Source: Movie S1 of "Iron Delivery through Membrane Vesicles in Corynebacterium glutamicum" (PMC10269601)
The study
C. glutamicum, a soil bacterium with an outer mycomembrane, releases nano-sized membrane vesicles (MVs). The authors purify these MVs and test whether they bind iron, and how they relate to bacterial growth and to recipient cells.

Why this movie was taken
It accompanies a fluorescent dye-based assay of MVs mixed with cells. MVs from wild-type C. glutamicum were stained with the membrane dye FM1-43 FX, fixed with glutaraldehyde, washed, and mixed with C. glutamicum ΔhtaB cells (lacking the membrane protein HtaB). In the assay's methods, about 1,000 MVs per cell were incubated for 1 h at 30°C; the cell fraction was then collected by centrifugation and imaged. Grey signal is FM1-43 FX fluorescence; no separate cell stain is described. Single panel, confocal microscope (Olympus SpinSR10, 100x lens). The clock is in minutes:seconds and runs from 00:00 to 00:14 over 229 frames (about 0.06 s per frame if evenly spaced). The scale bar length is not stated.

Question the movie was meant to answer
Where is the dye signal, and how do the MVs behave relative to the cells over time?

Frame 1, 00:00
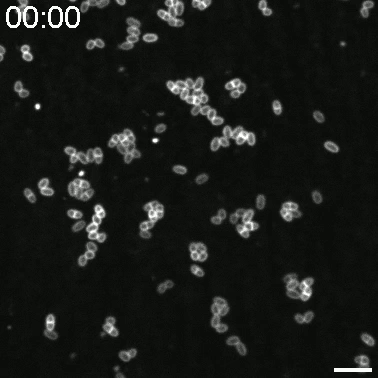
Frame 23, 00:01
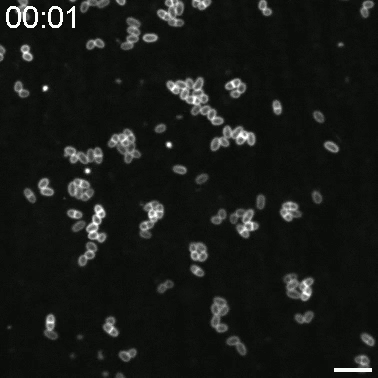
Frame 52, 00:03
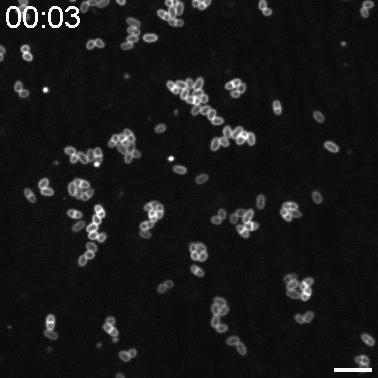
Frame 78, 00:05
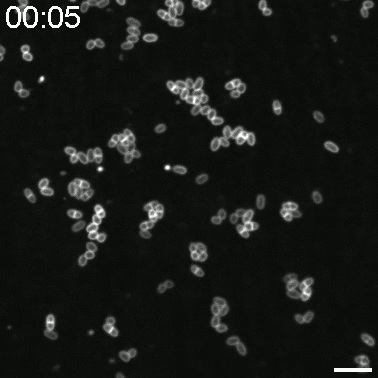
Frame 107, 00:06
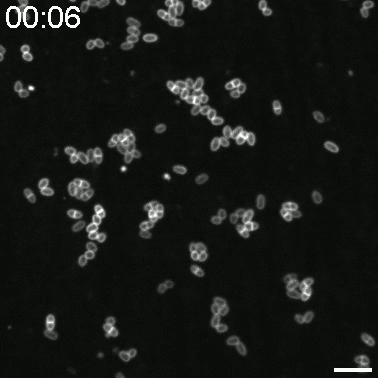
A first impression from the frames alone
Cells carry smooth envelope label, yet no visible particle is captured and no rim shows distinct lasting docked spots. Seen: every visible cell has a nearly continuous labelled outline from the first frame. I see no lasting discrete spots seated on the rims. The bright clumps and many faint specks touch cells and leave without brightening them. Inference: if the label came from many intact docked fixed vesicles, uneven rims and some retention during imaging would be likely. Smooth rims plus release fit dye or lipid moving from vesicles to cells, or carried-over dye. A dense coat of unresolved vesicles remains possible, and fixation should limit dye exchange but not stop it. This bears directly on whether the dye signal can be read as vesicle binding.

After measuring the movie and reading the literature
Vesicle dye fills walls inside dividing bacteria
In a movie meant to show vesicles meeting bacteria, no visible particle is seen to stay on a cell, and in five measured dividing cells the dye also fills the closed wall inside the cell, where whole vesicles cannot reach, so at least part of the glow is probably dye that moved into the cells' own membranes.

What is missing comes first: no dye-only or vesicle-depleted control exists, and there is no second movie, so the route of the dye cannot be tested here.

The movie was taken to show C. glutamicum vesicles meeting ΔhtaB cells. The paper reads the dye on cells as attached, perhaps fused, vesicles. The first reader doubted this because rims are smooth and no particle stays.

The observation holds. Eight of eight isolated cells have nearly even outlines (CV 0.05-0.13), already labelled at frame 1. Two of three bright clumps touch cells; all 18 visits end within 11 frames. Mobile specks are no commoner on the rim than beside it, though they are about twice as common near cells as far away. Planted lasting captures of typical speck brightness (20 grey levels) are always recovered, and no real one was identified; captures below about 12 levels would be missed. Rims touched by clumps rose about 1-3% more than untouched parts of the same cell group, within cell-to-cell variation, so slight dye transfer at contact is not excluded.

The smoothness argument is weaker than it looks: a near-packed coat of similar 150-nm vesicles would look as smooth.

A stronger argument lies in dividing cells. In five of five fitted cells the cross-wall is 1.8-2.0 times the rim, and the extra signal peaks in the cell's middle. Seven of seven non-dividing cells lack it. Two touching cells also make a bright line, but eight of eight such pairs are pinched there (width 0.71-0.83), while the five septa are not (1.04-1.12). Models of a furrow ring or touching cells fit worse than a filled disc. Closure is judged from shape in light images only. Whole vesicles of about 170 nm cannot enter such a wall, and fusion with the mycomembrane should not fill it, since the septal bilayer is not connected with it. Micrographs of cells given 1,000 vesicles each look smooth. Cells lacking the mycomembrane still take two thirds of the dye, which fits dye in the inner membrane but also attachment.

I conclude that dye has reached the cells' inner membranes (about 85%) and probably makes most of the signal (about 75%); both are inferences. Leftover dye, exchange at contact, or fusion followed by exchange all remain open.

Vesicle delivery is not overturned: HtaB westerns support it independently. The caution is that Figs 4A and S4A may not count attached vesicles. Dye transfer is a known confound; an earlier bacterial study controlled for it with a covalent label and immunogold. Only the septum test is new.

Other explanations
1) Dense coat of unresolved vesicles as the main signal (~12%). For: simulated hard-core coats of ~130 equal vesicles give residual CV 0.035, or 0.073 with log-sd 0.5, overlapping data, so smoothness alone cannot exclude a coat. Against: filled septa; smooth SEM; 14-30 median visible specks would supply a cell's in-plane light (weak, speck brightness biased). Sparse docking (25 vesicles, mean CV >=0.26) does not fit. A coat PLUS dye transfer remains possible.
2) Fusion with the mycomembrane, then spread (~30% as contributing route). For: protein transfer. Against: cannot alone label septa; fixed vesicles should fuse poorly (inference).
3) Vesicles in the furrow (<5%): ring, not disc.
4) Bands are contacts between two cells (<5% for the five counted): not pinched, unlike 8 of 8 pairs. Bright bands in clusters may often be contacts and are not counted.
5) Direct staining of cells after mixing (~5%): legend says 'Stained cells were observed'; Methods passages describe none. Same picture expected.
6) Autofluorescence (<2%): -MV near 100 against ~6,000 (Fig 4A).
7) Focus/bleaching hiding captures (<5% for amplitude >=20; real possibility for <=12).

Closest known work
Nearest: PMC5699187 (opened, passages): lipophilic dyes label recipient mammalian cells without matching vesicle content, even from vesicle-depleted samples. Same confound; differs in dye, cells, carrier. Left as new: only the filled-septum evidence in a bacterium-to-bacterium MV assay (5 cells, one movie).
PMC10269601 (source, opened passages): same movie, read as attachment/possible fusion.
PMC13145352 (opened passages): dye comparison incl. FM4-64 on bacterial EVs; warns of dye transfer.
PMC7768372 (opened passages): dyes may diffuse to other membranes; protein tag proposed.
PMC11078409 (opened passages): cells soak up excess dye from EV samples.
PMC5383704 (opened passages): FM4-64-labelled MVs on bacteria, checked with FITC, DiO and immunogold; Gram-negative MVs.
PMC12021427 (opened passages): septal bilayer unconnected to mycomembrane.
PMC13643282 (opened passages): surface nanobody likely cannot reach the ingrowing septum; mycomembrane glycolipid diffuses in seconds.
PMC7835258 (opened passages): FM4-64 imaging of C. glutamicum MV formation.
PMC7118173: opened, no match for membrane stains. PMC6693343: not available.

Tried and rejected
Rim smoothness as proof against a coat: rejected. Light budget as proof: weak. Septal brightness alone as proof: rejected, because touching pairs reach 1.24-1.66 x rim; needs the width test. First clump tracks wrong, redone. Rim brightening by contact: small, unresolved. Septum bleaching 0.79-0.86 against 0.76-0.82 elsewhere: uninformative. First hard-core simulation returned nothing. Two septum fits mis-oriented. The automatic long-axis census failed on some single cells (profiles running off the cell or onto the pole, e.g. objects 16, 17, 27, giving false 'bands' of 1.4-1.7); these are not counted. The later model gives disc centre/edge 1.21-1.28, lower than the 1.41-2.02 measured, so that ratio is used only to separate disc from ring (0.10-0.45).

